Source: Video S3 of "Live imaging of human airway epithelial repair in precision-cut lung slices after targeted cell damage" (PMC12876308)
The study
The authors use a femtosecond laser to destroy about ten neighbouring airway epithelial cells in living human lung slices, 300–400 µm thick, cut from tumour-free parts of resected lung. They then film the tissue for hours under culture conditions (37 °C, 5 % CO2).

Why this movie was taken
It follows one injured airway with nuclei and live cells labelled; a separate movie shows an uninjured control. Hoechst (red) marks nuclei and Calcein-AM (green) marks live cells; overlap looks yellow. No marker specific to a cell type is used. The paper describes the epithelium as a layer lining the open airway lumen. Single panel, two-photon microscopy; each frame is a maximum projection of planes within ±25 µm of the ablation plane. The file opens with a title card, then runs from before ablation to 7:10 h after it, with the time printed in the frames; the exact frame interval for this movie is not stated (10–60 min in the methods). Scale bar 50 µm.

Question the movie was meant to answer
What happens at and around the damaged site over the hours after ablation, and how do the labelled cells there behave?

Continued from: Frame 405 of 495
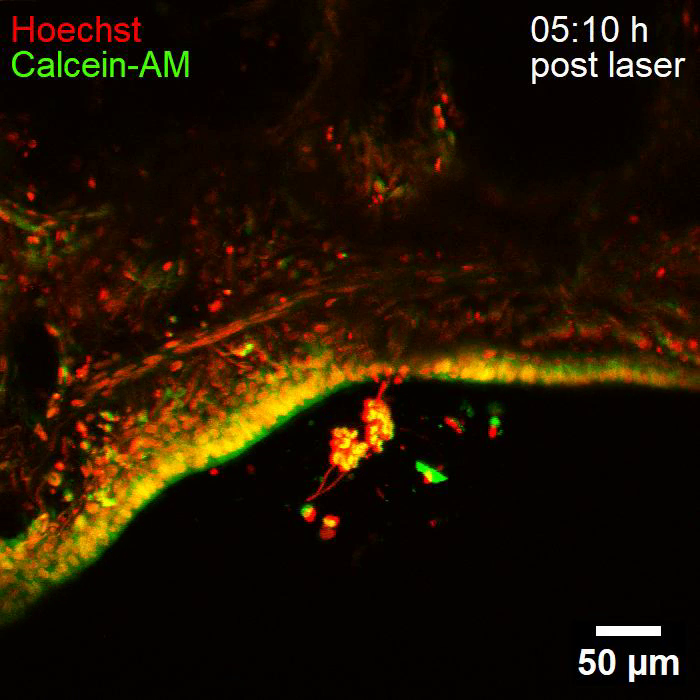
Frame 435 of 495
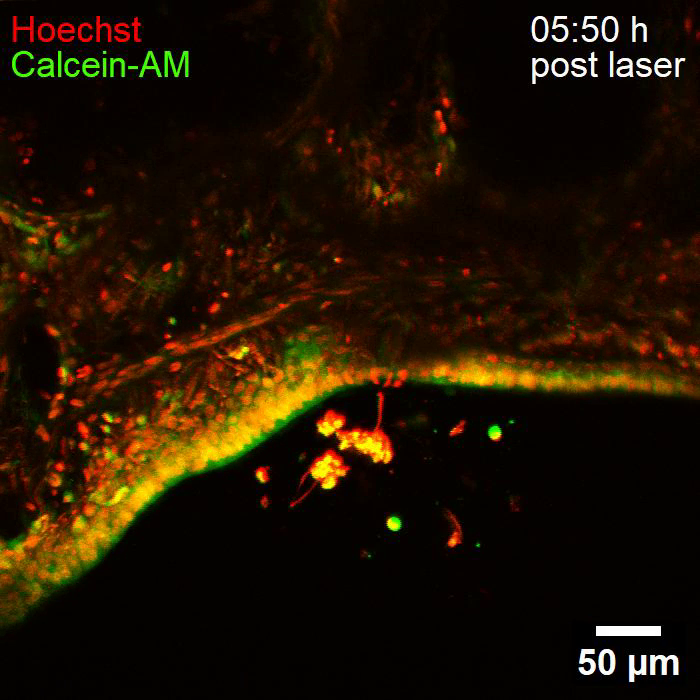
The wound's dead-cell cap is being carried further into the lumen, probably through intermittent pulling rather than one steady force. Its Hoechst-positive stalk lengthens from about 15 to 30 µm and no longer visibly meets the wall, so the tether may be breaking, or its end may have left the imaged depth. A few nuclei stay behind on the epithelial bridge, which remains thin. The attached mass splits into three lobes, then one stretches until it touches its neighbour again, as living cells clinging to sticky DNA or mucus might do.

The strand reopens into a loop, then narrows again with no body at its tip, weakening my suggestion that the two rounded bodies pulled it. The wedge-shaped cell may be the one that rounded up about 35 µm away, then disappeared; rounding fits lost traction as well as a motility pause.

In the base of the bend-side flank, a diffuse Calcein patch grows to about 25 µm. Spreading cells or a fold entering focus could explain it.

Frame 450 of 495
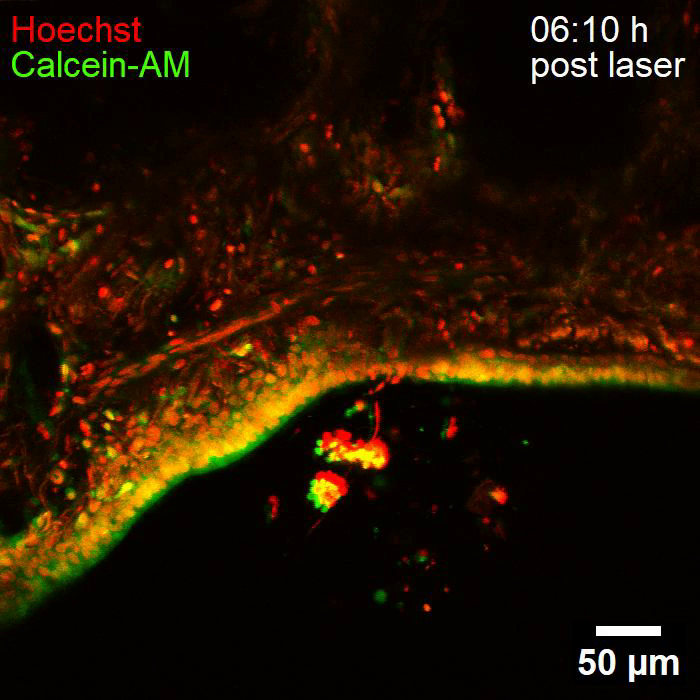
The shed cap is loosening into separate clumps while its last corpses seem to be peeling off the epithelium. The small lobe nearest the bend has rejoined the main mass, but the lobe farthest from the wall has moved about 15 µm deeper into the lumen, opening a gap. The nuclei left at the wound now slant off the wall toward the Hoechst-positive stalk, almost meeting it, so the tether may still be pulling. My suggestion that it was breaking is therefore weaker.

Calcein now sits toward the bend side of Hoechst in several free bodies; movement between channel acquisitions could mimic separation of living and dead cells.

Both round Calcein-bright cells have gone, and fainter, smaller bodies lie deeper in the lumen. Drift explains this at least as well as migration or lysis.

The living bridge looks slightly fuller but still lacks a thick Calcein rim. The Calcein patch in the bend-side flank has faded as connective-tissue nuclei came into view, making a depth change likelier than cell spreading.

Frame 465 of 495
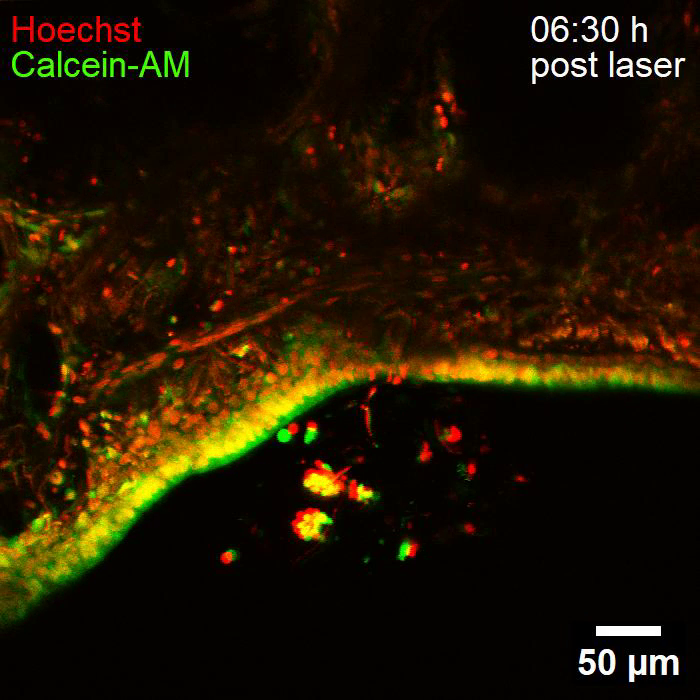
The wound has probably lost its last hold on the shed cap. The main mass and the lobe beyond it have both moved about 25–30 µm deeper into the lumen, and a small piece has split from the main mass on the side away from the bend. The Hoechst-positive stalk now ends freely on the lumen side, while a short Hoechst-positive spike juts from the departing mass, so the tether probably snapped near that end. Its upper part, the slanted piece that joined the wall nuclei at the last look, has also come off by a few micrometres and drifted toward the bend. Both attachments therefore seem to have given way, unless a link lies outside the imaged depth. Mucociliary flow or crawling leukocytes could have supplied the pull.

A round Calcein-bright cell about 10 µm across now sits beside the bend-side apical surface, among other new, untracked bodies. Calcein lies on different sides of Hoechst in different bodies, so simple channel misalignment cannot explain it; independent movement between acquisitions could.

The layer over the wound stays thin, and its stretch with less than half the flank's Calcein grows from about 20 to nearly 40 µm. The bend-side flank brightens in Calcein as its diffuse patch returns and connective-tissue nuclei fade, which suggests a depth change.

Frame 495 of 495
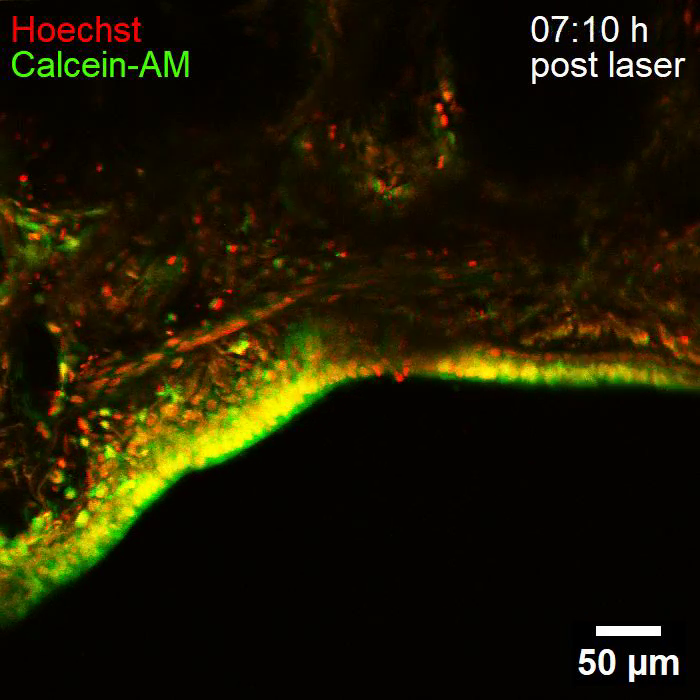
The airway lumen has been cleared abruptly, leaving a thin, Calcein-poor wound with a few corpses still attached. By 6:50 h every free clump and the stalk had gone, and none returns by 7:10 h. Lysis would have left Hoechst-stained nuclei, and independent crawling would hardly remove every body within 20 minutes. The tissue beneath keeps much the same pattern across the loss, so a shift of the slice is a poor explanation. Bulk removal fits better, perhaps as one mucus-bound raft swept off by cilia or by medium flow. That makes shared transport likelier for some of the earlier movements I credited to leukocytes; the bodies remain unidentified, and homing to the wound is unproven.

The epithelium stays in place. A small V of Hoechst-positive, Calcein-poor nuclei still projects from the wound, beside where the tether was anchored. The cover is low, without a thick apical rim, and its Calcein-weak stretch has widened from about 60 to 70 µm. Retraction, thinning or dye loss is possible. But the uninjured airway of the same study also develops a Calcein-poor stretch of some 35–60 µm after about five hours, so this dimming is not specific to the wound. Seven hours have brought debris removal and at best partial coverage, not a visibly restored columnar barrier.

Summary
The airway epithelium is a living barrier whose intact cells retain Calcein. The laser lysed a roughly 90 µm stretch, which lost Calcein but kept its nuclei. By 0:10 h these corpses were displaced lumenward above a thin living layer, which dipped in Calcein at 0:30 h and looked fuller by 0:50 h as one margin tapered inward. Surviving basal cells, spreading neighbours, or both probably supplied it. The attached corpse cap then shortened from about 80 to 45 µm by 3:10 h, partly by bending out of the imaged depth, and from about 1:20 h it gained Calcein-positive spots on its lumen face.

At 3:30 h bodies with Hoechst and Calcein appeared in the lumen, and by 4:30 h a clump had joined the cap. Meanwhile the layer beneath lost Calcein at the margin away from the bend. By 5:10 h the mixed mass hung from a Hoechst-positive stalk, which looked free at both ends by 6:30 h. Every free clump had gone by 6:50 h. At 7:10 h a few corpses remained on a low stretch with weak Calcein and no thick apical rim. Early coverage and later debris removal therefore did not visibly restore a columnar epithelium.

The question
Partly. Frames 75–154 show local lysis, corpse displacement and a living layer beneath. Frames 195–315 show Calcein-positive spots building up on the cap; frames 330–405 show bodies gathering on the lumen side, then the mass lifting away; frames 465–495 show detachment and disappearance. Accumulation is clear. The tissue pattern hardly changes when the bodies arrive or leave, so a slice shift does not explain either, and the uninjured control airway stays almost free of such bodies. Changing shapes suggest that some are motile leukocytes. In another airway of the study, CD11b-positive cells end up beside debris shed from the wound, which makes immune identity plausible, although that lumen held many bodies before injury. Here identity, active homing and engulfment are not shown: no marker identifies these cells, none was tracked to the wound, one probable cell moved away, and shared transport could explain much of the motion. Connective-tissue cells showed no convergence. Lasting closure is also uncertain, because the covering layer is Calcein-poor from about 4:30 h and the imaged depth drifted.

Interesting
First, a living layer underlay the corpses within ten minutes, too fast for ordinary migration from the margins. Deep-lying basal cells may have survived and formed an immediate patch. I am moderately confident; a depth shift could contribute. In airway organoids, repair after ablating up to ten cells was only partial at 4 h and closed by 24 h (PMC10514509), so early cover need not mean repair. Basal-cell labelling (KRT5 or p63) with full three-dimensional stacks would test this, and a permeability tracer would test sealing.

Second, Hoechst-positive strands and a stalk linked corpses and living bodies and changed shape as if under tension. They could be DNA-rich mucus, stretched chromatin or neutrophil extracellular traps. The study's mucus-stained movie shows stained strands, then a growing mound, projecting from a wound, so mucus is a fair candidate. Tension is fairly likely; composition is unknown. DNase, mucin and citrullinated-histone staining, and blocking ciliary beating or leukocyte motility would separate these possibilities.

Third, the wound-covering layer was Calcein-bright at 0:50 h but fell below half the flank's level over part of its length by 4:30 h and weakened further by 7:10 h. The bridging cells could be thinning, losing dye, dying or retracting. Confidence is low, because depth drifted and an uninjured airway also developed a Calcein-poor stretch late in its recording. A membrane reporter, a death dye and drift-corrected stacks would distinguish these.

